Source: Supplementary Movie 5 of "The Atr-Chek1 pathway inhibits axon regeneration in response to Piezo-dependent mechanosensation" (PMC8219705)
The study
The authors cut sensory axons in Drosophila larvae with a two-photon laser and test how the Atr-Chek1 checkpoint pathway, known from the DNA-damage response, affects axon regrowth and recovery of function.

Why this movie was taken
It belongs to a gentle-touch test. Class III da neurons sense gentle touch, and their axons enter the ventral nerve cord segment by segment. The T1 and T2 axon bundles (first two thoracic segments) were cut in the nerve cord 72 h after egg laying; T3 and A1 (third thoracic, first abdominal) were left uninjured. This larva has Rad17, a checkpoint gene, knocked down by RNAi in class III da neurons and is filmed 8 h after injury. Segments are touched with an eyelash. Printed labels give the segments tested and the authors' score: 0 no response, 1 stop, 2 recoil or turn, 3 one step back, 4 two or more steps back. No fluorescent signal is shown; frame interval and scale are not stated.

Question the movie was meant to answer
How does the larva respond to touch on the injured segments, and on the uninjured ones, at this time after injury?

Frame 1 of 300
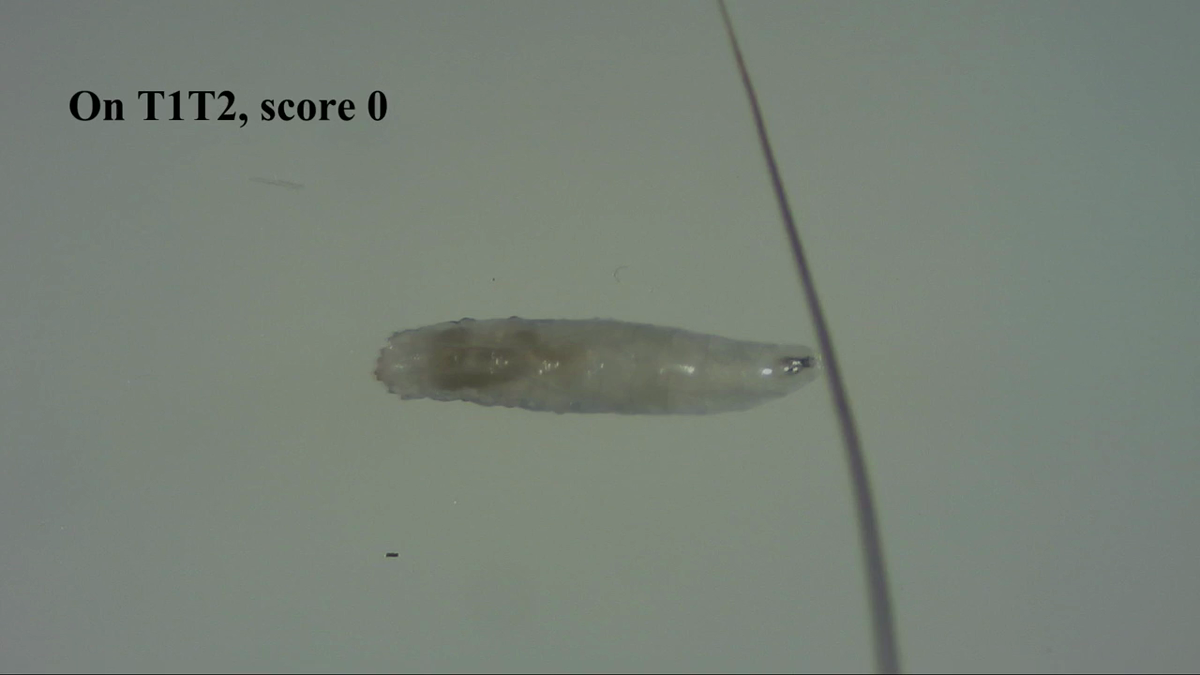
The system is a touch reflex running from the skin to the nerve cord and back to the muscles. In each segment, class III da neurons spread dendrites beneath the epidermis. Other work shows that gentle deflection opens mechanosensitive channels there, including NompC, and the neurons fire. Their axons carry the spikes into the ventral nerve cord, where interneurons and motor neurons can interrupt forward peristalsis and make the larva pause, recoil, turn or back up.

Here the T1 and T2 axon bundles were cut inside the cord, so the thoracic skin should still detect touch but its signal should be cut off from central targets. T3 and A1 keep their input and test whether the rest of the circuit and the muscles work. Rad17 knockdown is meant to weaken Atr-Chek1 signalling in these neurons, but 8 h is probably too early for functional regrowth, so a deficit now would mainly confirm the injury.

The larva lies straight and extended, its tapered head, marked by the dark mouth hooks, right beside the eyelash; firm contact is not certain. It shows no recoil or bend. The printed score of 0 is the authors' verdict on the T1/T2 trial; one still frame cannot yet show whether the larva is crawling or ignoring touch.

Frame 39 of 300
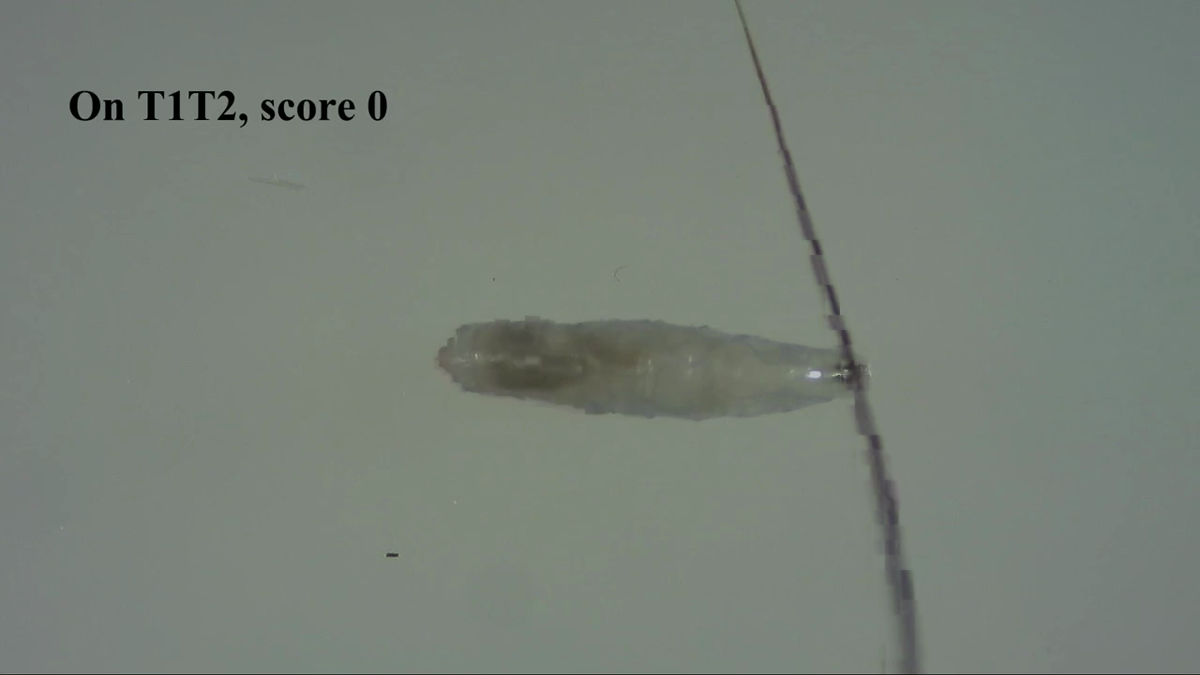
The larva keeps driving itself forward into the eyelash, so the crawling motor circuit is working and no withdrawal has been triggered. Front segments and tail first move forward together, as one wave finishes at the head and the next starts at the rear. The tail gains about 14% of a body length and the head about 12%, leaving the body slightly shorter. By about frames 20–29 the segments around the gut slide forward while the front holds still. The slowing of both ends is therefore probably the next wave travelling through the body wall, not a rest. In other work, larvae alternate a piston phase, when head and tail move together, with a wave phase (PMC9199175). Compression then nearly freezes the mid-body, so a brief hesitation cannot be excluded, but the larva does not recoil, turn or step back.

The hair comes into sharper focus as it crosses the head, suggesting that it has come down to the larva's level, though contact on T1/T2 skin is still not certain. If these segments are being touched, the lack of retreat fits the cut: class III neurons may still fire, but their spikes probably cannot reach cord interneurons.

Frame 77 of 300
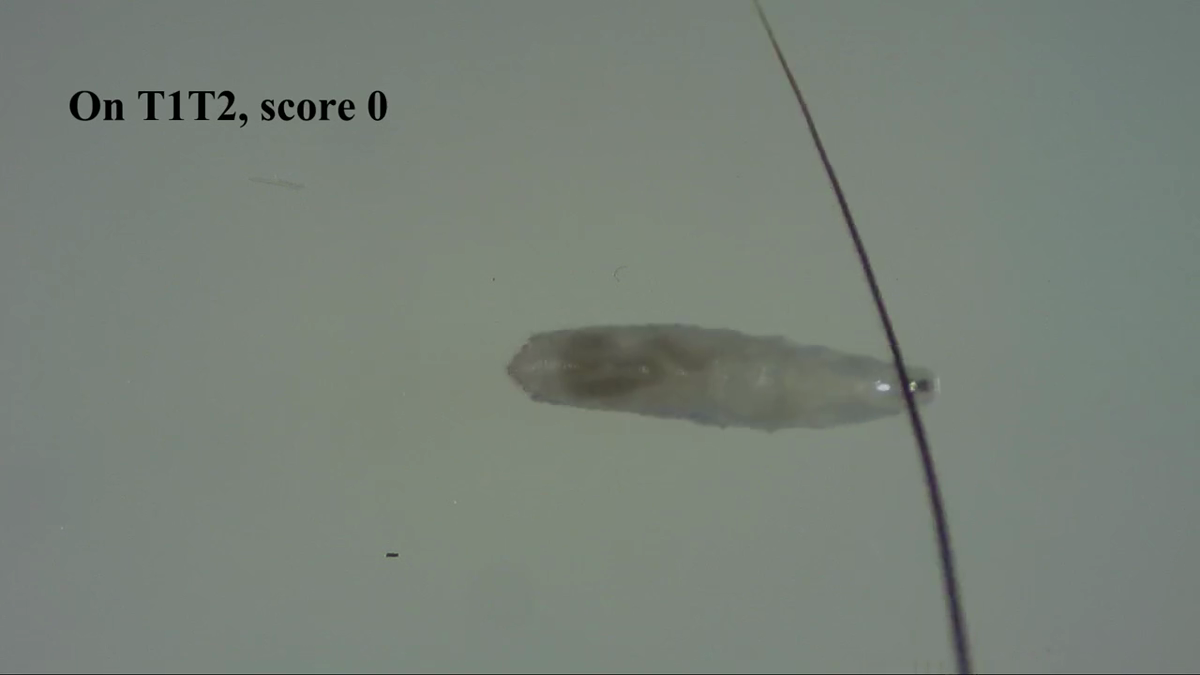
The larva carries its head under the hair without retreating, so the forward crawling circuit is still running uninterrupted by touch. Early on, the body seems hardly to move while the hair lies clear ahead of the mouth hooks, but compression freezes most of the mid-body there, so this is not good evidence of a pause. From about frame 56 the tail and head advance together to a total of about a sixth of a body length at nearly constant length, and the hooks pass beyond the hair. When both ends then slow, segments around and in front of the gut are still sliding forward, so the larva is probably passing a peristaltic wave along its body rather than stopping.

The hair now crosses just behind the mouth hooks, near the head–T1 boundary, so contact with T1 is plausible but T2 has probably not been reached. With no recoil, turn or backward step, this fits class III signals being lost at the cut. It is not proof: the touch may be too light, and head sense organs, whose nerves were not targeted, could also detect it.

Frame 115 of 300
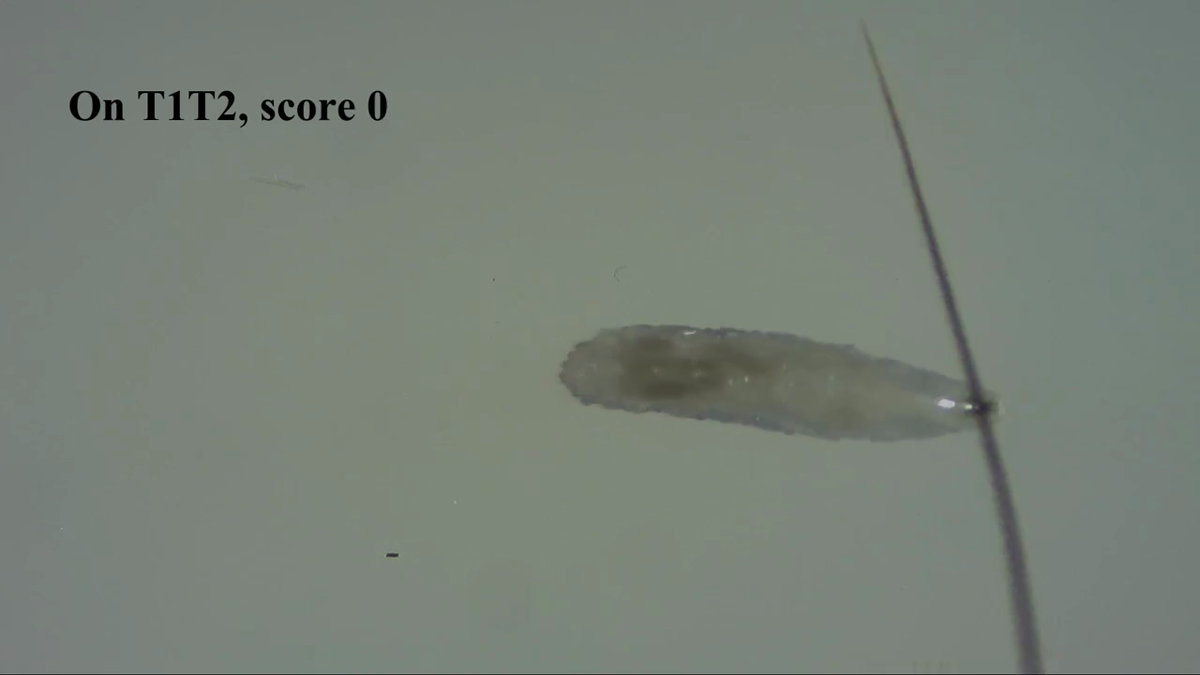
The larva completes another forward stride toward the hair, so its motor circuit continues forward crawling rather than retreat. Head and tail barely move at first, while the hair lies over the head–T1 boundary, but the middle segments still creep forward. The larva is therefore probably carrying a peristaltic wave through its abdomen, not resting between strides. The front then reaches ahead and the body lengthens slightly; the tail catches up fastest near the end, consistent with rear segments starting the next wave. Net progress is about a seventh of a body length, with no backward step.

The stillness of the two ends overlaps the likely T1 contact. The mid-body movement is weak in this compressed recording, so a slight slowing of the wave cannot be excluded, but a stop response is less likely and the authors score 0. The head end also drifts a few degrees sideways, gradually and without the sharp bend of a touch-evoked turn, so probably ordinary steering.

The hair moves ahead of the head and loses focus, probably lifting, before the mouth hooks pass beneath it again. Its crossing now tests the head more than T2, so this stride adds little direct evidence about the cut class III axons.

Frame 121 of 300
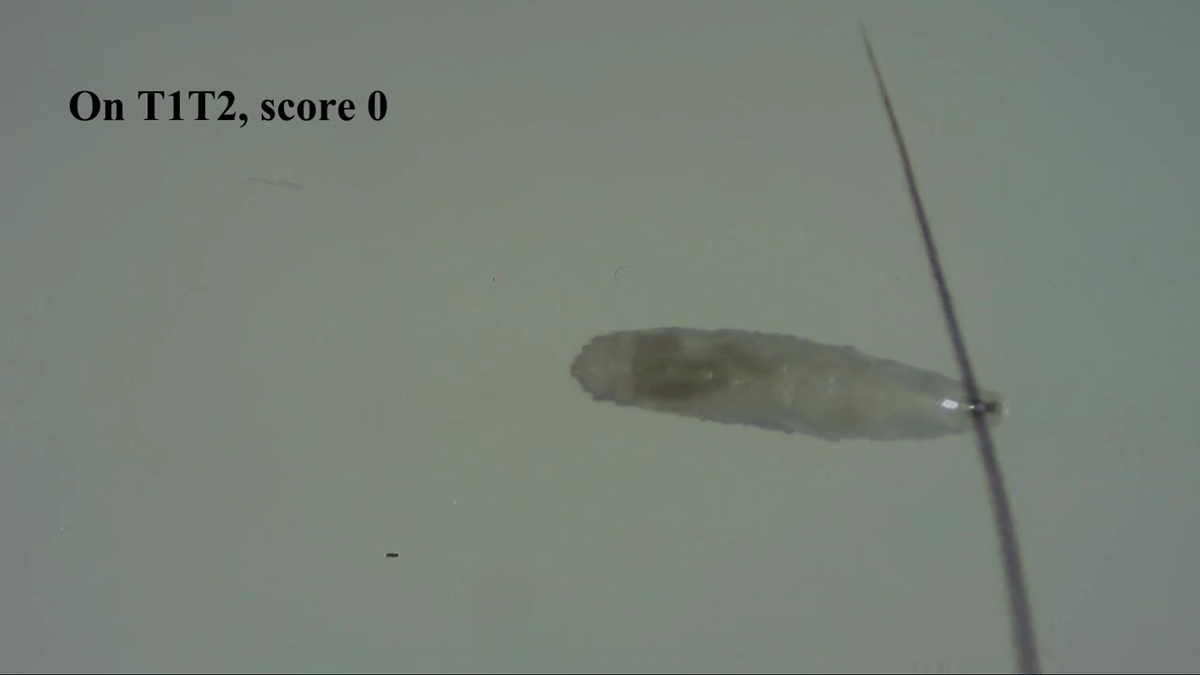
The larva is finishing the rear part of a forward stride, so its crawling circuit keeps running while the hair lies across its head. The tail slides forward by only two to three percent of a body length and tapers. The head gains a little less, mostly at the start, so the body shortens very slightly. Rear segment muscles are probably contracting and drawing the tail up. The dark gut contents shift forward with the tail and gain a sharper rear edge. In other work on crawling larvae, tail, gut and head move together before the body-wall wave passes forward, which may be what is seen here.

The tail slows over the last frames, too briefly to call a stop. The mouth hooks edge just past the hair, with no recoil, turn or backward step. The hair still tests mainly the head, so this adds little about the cut T1/T2 class III axons.

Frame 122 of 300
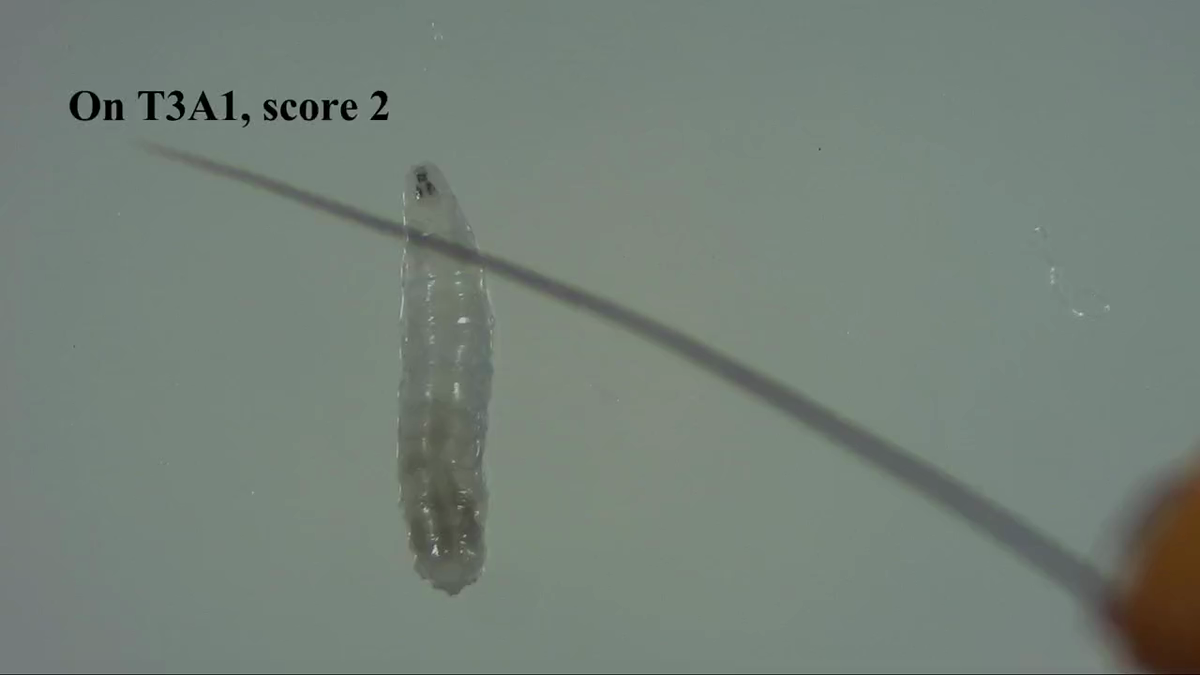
The test now moves to a reflex arc that should be intact: class III neurons of T3 and A1 kept their axons, so their spikes can still reach interneurons in the ventral nerve cord. The movie has cut to a new trial, so the larva's new heading is not a touch-evoked turn. The T1/T2 trial ended with no recoil, turn or backward step in view, in line with its score of 0.

The larva lies straight and extended, mouth hooks leading, with no visible bend or recoil yet. The hair crosses roughly a fifth of the way back from the head, probably near T2–T3, but it is blurred and may still be above the skin, so touch has probably not begun.

The authors' score of 2 predicts a recoil or turn. Because Rad17 RNAi acts in these neurons too, such a response would show that knockdown alone does not abolish touch sensing, and that the central circuit and muscles can still produce avoidance.

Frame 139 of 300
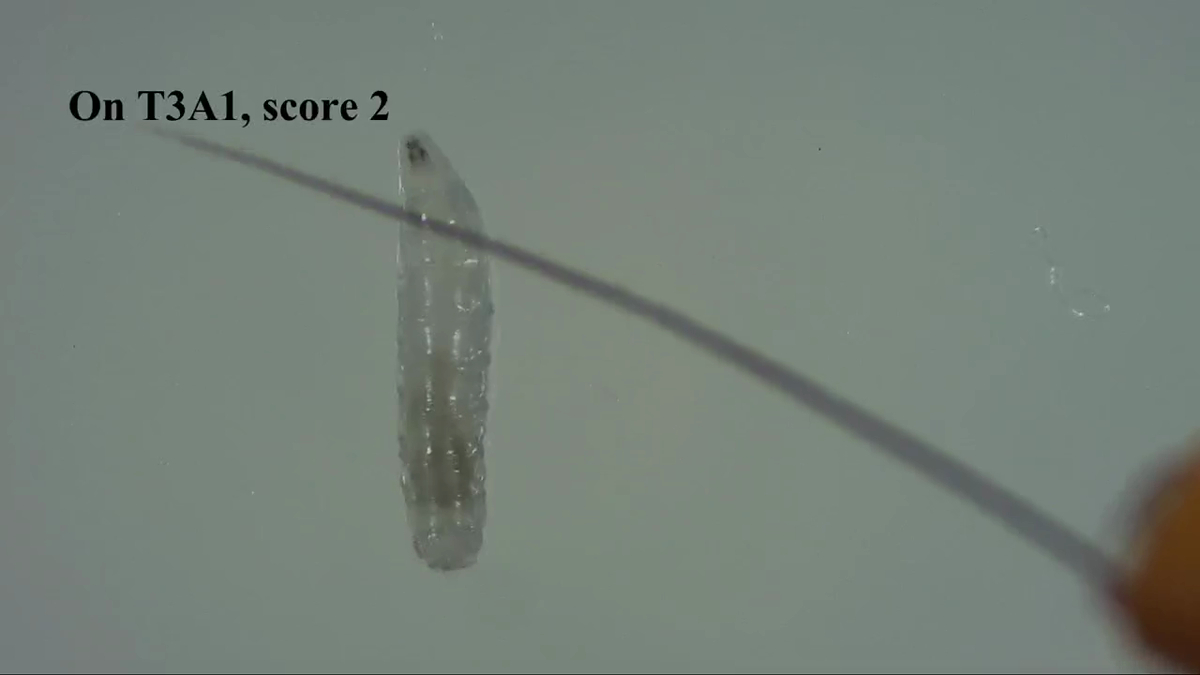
The larva is still crawling rather than avoiding touch. A contraction wave is already running forward through the middle of the body at the start; head and tail stay nearly still until it reaches the front segments. The head then extends by about 7% of a body length and the tail follows by about 5%, with no recoil, turn or backward step. The dark gut contents shift forward about twice as far as the tail, leaving a clearer zone at the rear. Most of that shift comes as the head extends, which supports the earlier idea that internal organs slide ahead during a stride, as tail muscles probably begin the next wave.

Because the larva advances under the hair, the crossing shifts back to just over a fifth of the way along the body, probably approaching T3. The hair is still soft-focused, so contact is unproven, and the initial stillness of the two ends is the wave phase of crawling, not a stop. The mouth hooks tilt slightly to one side, too little to count as a turn. The intact T3/A1 class III arc has probably not yet been driven strongly enough to interrupt crawling; the scored response is not visible so far.

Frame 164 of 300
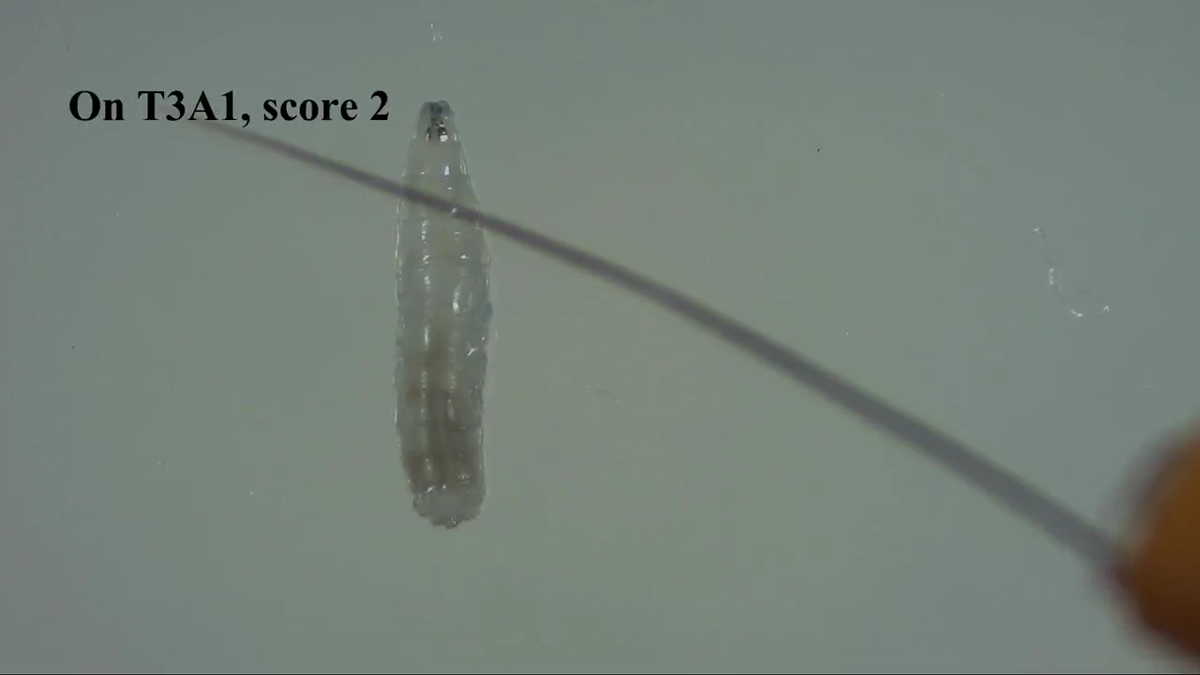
The larva completes the piston-like part of a forward stride and then sends the next peristaltic wave along its body, so the intact T3/A1 reflex arc has not yet produced visible avoidance. The head gains about 7% of a body length and stops; the tail gains about 10%, more gradually, and leaves the body slightly shorter. The tail also catches up with the gut contents, closing most of the clear zone at the rear. The earlier sideways tilt of the mouth hooks straightens out as the head extends, which supports ordinary steering rather than a turn evoked by touch.

Over roughly the last third of the interval the head holds still and the tail only creeps, but rear abdominal folds slide forward one after another. The larva is therefore not halting: a contraction is moving headward through the abdomen. The hair now crosses about a quarter of the way back, probably over T3, but remains soft-focused and shows no clear indentation of the cuticle. If class III neurons there are touched, they have not stopped the wave. The recoil or turn implied by the score of 2 is still not visible.

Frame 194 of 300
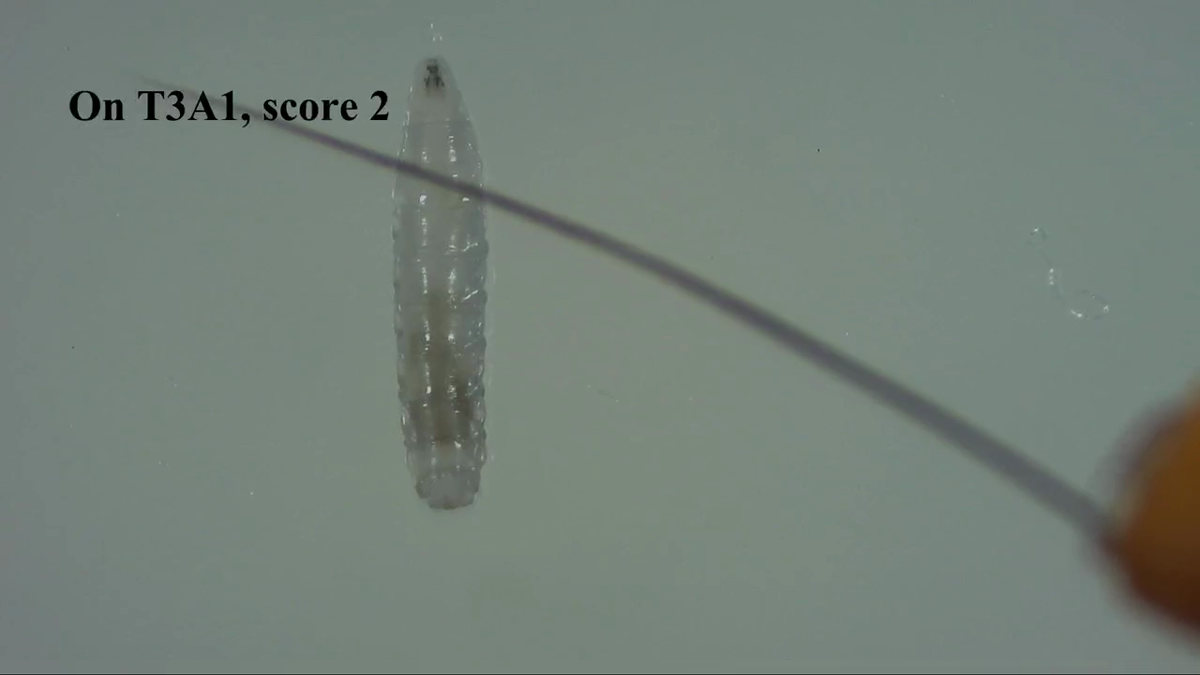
The larva carries one unbroken peristaltic wave from abdomen to head, so the intact T3/A1 arc has still not produced retreat. Head and tail look parked through roughly the first half of this interval, but the contraction travels steadily forward through the middle segments. The tail even relaxes back by about 1–2% of a body length once the wave has left it. When the wave reaches the front, the head advances by about a tenth of a body length while the tail begins to move again by less than half that, leaving the body about 6% longer. The dark gut contents move forward more than the tail and widen the clear zone behind them; they shift as the head extends, probably pushed by tail contraction ahead of the next body-wall wave.

The stillness of the two ends is thus part of the crawling cycle, not a stop driven by class III neurons. The hair moves forward with the larva and looks slightly sharper, so it is probably being lowered toward the skin; it crosses just over a quarter of the way back, probably near T3. Contact is still unproven. The uninterrupted wave suggests that any touch so far has been too weak to switch the circuit from crawling to avoidance.

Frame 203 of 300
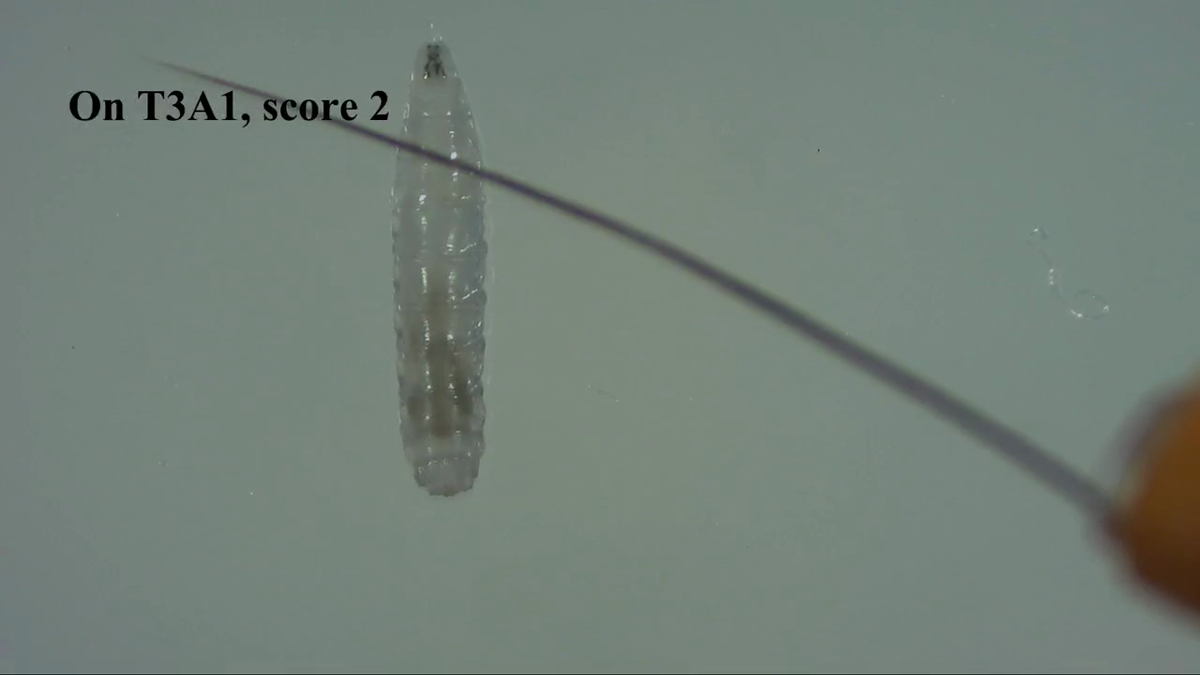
The larva is still finishing a forward stride, so its T3/A1 reflex arc has not yet switched the cord circuit to avoidance. Head and tail each advance by about 3% of a body length, leaving total length almost unchanged, while the mid-body folds hardly move. The head gains most of its distance early and then nearly stops; the tail creeps on. The tail also gains slightly on the dark gut contents, narrowing the clear zone behind them. This fits the wave's early phase, when rear muscles draw the tail in before the contraction has carried the middle segments forward.

The hair sharpens along its length and its tip becomes clear, so it is probably coming down to skin level. It still crosses about a quarter of the way back, near T3, without visible indentation. The head's slowing could be a first hesitation driven by class III neurons, but the end of its reach is equally plausible. No recoil or turn is visible.

